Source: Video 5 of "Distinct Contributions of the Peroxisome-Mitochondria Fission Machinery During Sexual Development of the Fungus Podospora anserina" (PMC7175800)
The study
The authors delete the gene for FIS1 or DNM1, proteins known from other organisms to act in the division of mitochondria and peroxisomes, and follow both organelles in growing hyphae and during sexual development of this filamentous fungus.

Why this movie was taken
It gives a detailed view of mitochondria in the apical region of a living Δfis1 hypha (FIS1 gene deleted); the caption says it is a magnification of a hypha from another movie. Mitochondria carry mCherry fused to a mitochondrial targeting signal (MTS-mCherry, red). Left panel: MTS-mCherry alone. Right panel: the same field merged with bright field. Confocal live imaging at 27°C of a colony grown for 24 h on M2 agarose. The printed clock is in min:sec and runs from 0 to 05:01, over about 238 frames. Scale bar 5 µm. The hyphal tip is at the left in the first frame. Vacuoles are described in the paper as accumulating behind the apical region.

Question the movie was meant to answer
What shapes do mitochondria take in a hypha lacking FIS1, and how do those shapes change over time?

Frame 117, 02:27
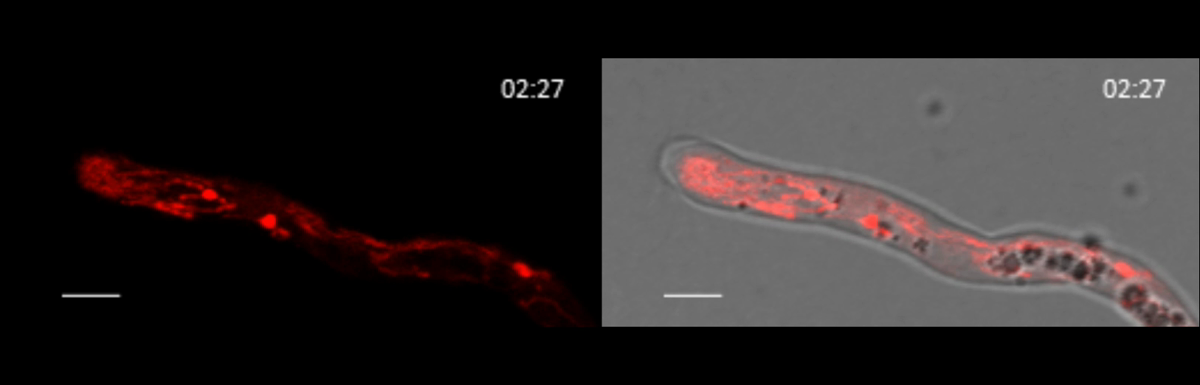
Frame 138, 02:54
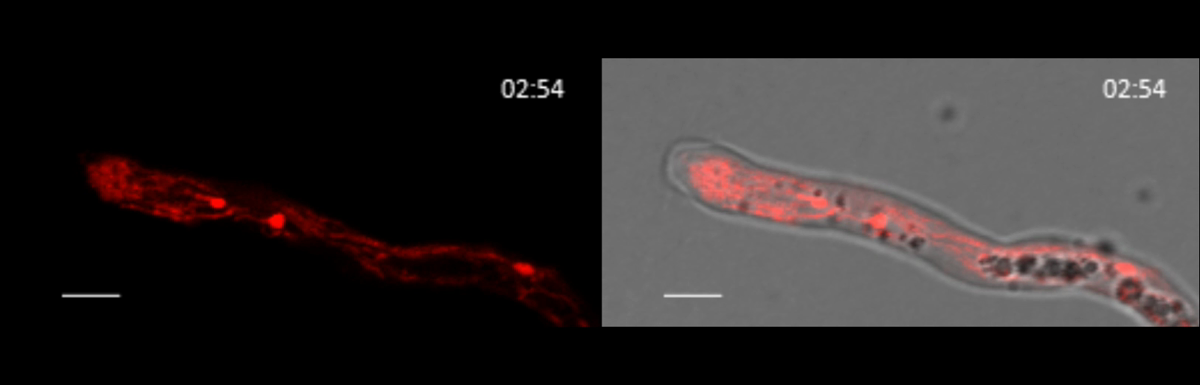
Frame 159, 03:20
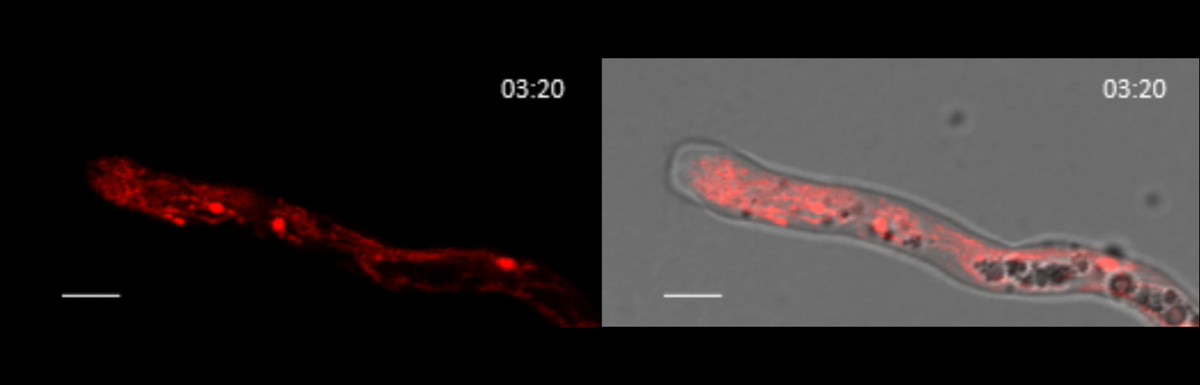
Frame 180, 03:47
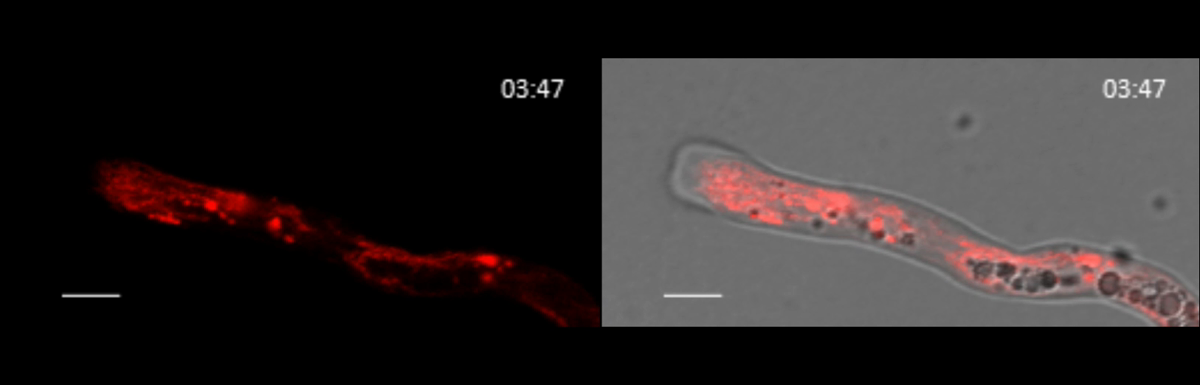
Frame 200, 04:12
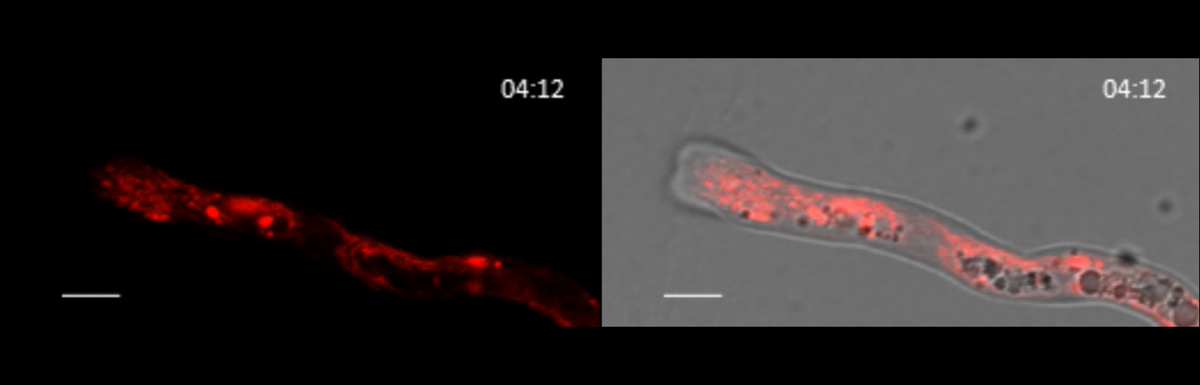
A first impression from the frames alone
A single growing tip flattens, squares off, widens and forks within about 2.5 minutes. Frames: the dome blunts by 02:54, is flat to square by 03:20-03:47, notched by 04:12 and two-lobed by 05:01, while width rises from about 4 to 7 µm and extension slows. The background concerns mitochondria and does not mention apical branching. Established: apical branching in Neurospora is linked to loss of the single vesicle centre at the tip. Inference: expansion moves from one centre to the two corners before the middle stalls, so the square stage may be the moment when one polarity site becomes two. Whether FIS1 loss or imaging light favours it is unknown; the notes report a neighbouring mutant hypha that stayed narrow.

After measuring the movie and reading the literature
A fungal tip slows, flattens and forks
In one hypha lacking FIS1, the growing tip slowed, flattened and became two-lobed within minutes, much like the tip splitting already described in Neurospora; whether losing FIS1 matters was not tested.

A filamentous fungus grows at its tip, and makes new tips by branching behind the apex or, less often, by splitting the apex. The first reader saw the tip of a Δfis1 hypha of Podospora flatten and fork. That is real, in one hypha; Movie 4 shows the same event at lower magnification.

What cannot be tested comes first. There is no vesicle marker, no wild-type fork count, no light series, and the movie ends before the lobes become tubes. So the cause, the polarity mechanism and any FIS1 link are open.

The field drifts by about 10 µm, so the outline was measured against a free speck; corrected shank outlines overlie each other. The tip advanced at about 3 µm/min until 130 s, then at 1.1-1.2, recovering to about 1.5. Slowing thus precedes the visible fork. Just behind the front the width rose from about 5 to 8.5 µm, halo included, while 10 µm back it changed from 6.3 to 6.8 µm. The bay at the front reached 0.65 µm.

I then asked where the front expands, repeating the measurement in 36 settings. At frames 90-117 the pole leads (both shoulders ahead in 0/36). In between, expansion is roughly even. After frame 210 the pole slows and both shoulders lead in 34/36. The reader's finer claim, that both corners take over before the middle stalls, fails: 13/36 settings at frames 180-210, with only the lower shoulder consistently ahead. My own first map had suggested it, and I withdraw that.

The broad sequence is known. A Neurospora paper summarises spontaneous splitting on agar as loss of the vesicle centre, slower uniform growth, then two centres, and says collision splits do not slow. Slowing here favours spontaneous splitting over a hidden obstacle. In Podospora, apical branching is described as slightly behind the apex, 41 ± 11 µm, so a split at the very tip is modestly unusual.

Nothing ties it to FIS1. One of two mutant tips in Movie 4 forked; the other kept growing, by a coarse measurement. None of four independent movies caught a splitting tip. Branched hyphae also appear in wild-type and complemented strains. The passages, figures and supplements opened do not describe the event.

Verdict: a clear single example of apical branching, ordinary in kind. Fork counts in wild type and Δfis1, with a vesicle marker, would be needed for more.

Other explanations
1. Imaging-light injury or swelling as main trigger, about 15% (can coexist with branching). For: continuous scanning; slowing during imaging. Against: the sibling in the same field kept 4-5 µm width at 2 µm behind its tip and moved at about 4-6 µm/min after 60 s (coarse outline; 1.6 µm/min in the first 60 s, and width at 171 s read 2.9 as it reached the border, so this control is weak).
2. FIS1 loss favours true tip splitting, about 7%. For: mutant grows slower (0.185 vs 0.249 mm/h); P. anserina apical branches are described as slightly subapical, 41 ± 11 µm. Against: one event, sibling unforked, wild type and the complemented strain also show branched hyphae.
3. Collision with an unseen obstacle, about 8%. For: similar shape; tip tilts in focus, so a hidden surface is possible. Against: none visible, and collision splits are reported without slowing.
4. Focus or drift artefact, under 2% for the fork. Against: stable shank and same shape in Movie 4. It does inflate absolute widths through the halo.

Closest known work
PMC6613077 (opened), nearest: summarises spontaneous apical branching of N. crassa on agar as regular but rare, V-shaped, with reduced extension, loss of the vesicle centre, uniform slow growth, then two centres. Same: slowing, near-even expansion, fork in minutes. Different: species, mutant, no vesicle marker here. Left as new: one outline time course in Podospora.
PMC10213032 (opened): P. anserina apical branching statistics; described as slightly subapical, 41 ± 11 µm. Here the split is at the apex.
PMC9296542 (opened): models P. anserina apexes dividing in pairs; no tip-shape sequence in the passages read.
PMC7389182 (opened): wall review; no fork sequence in passages read.
PMC3365027 (abstract only, not opened): Neurospora coronin deletion, distorted hyphae.

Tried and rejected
The claim that both shoulders outpace the pole at frames 180-210 was dropped after a check (13/36 settings). A first outline leaked into the panel border and two speck tracks failed; replaced by a check. One Movie 4 speck that did not move was treated as dirt in the optics. A first sibling measurement crashed. Rates before frame 73 rejected. One paper id tried from memory was unrelated. A search linking mitochondrial fission genes to hyphal branching found only the source paper as relevant.

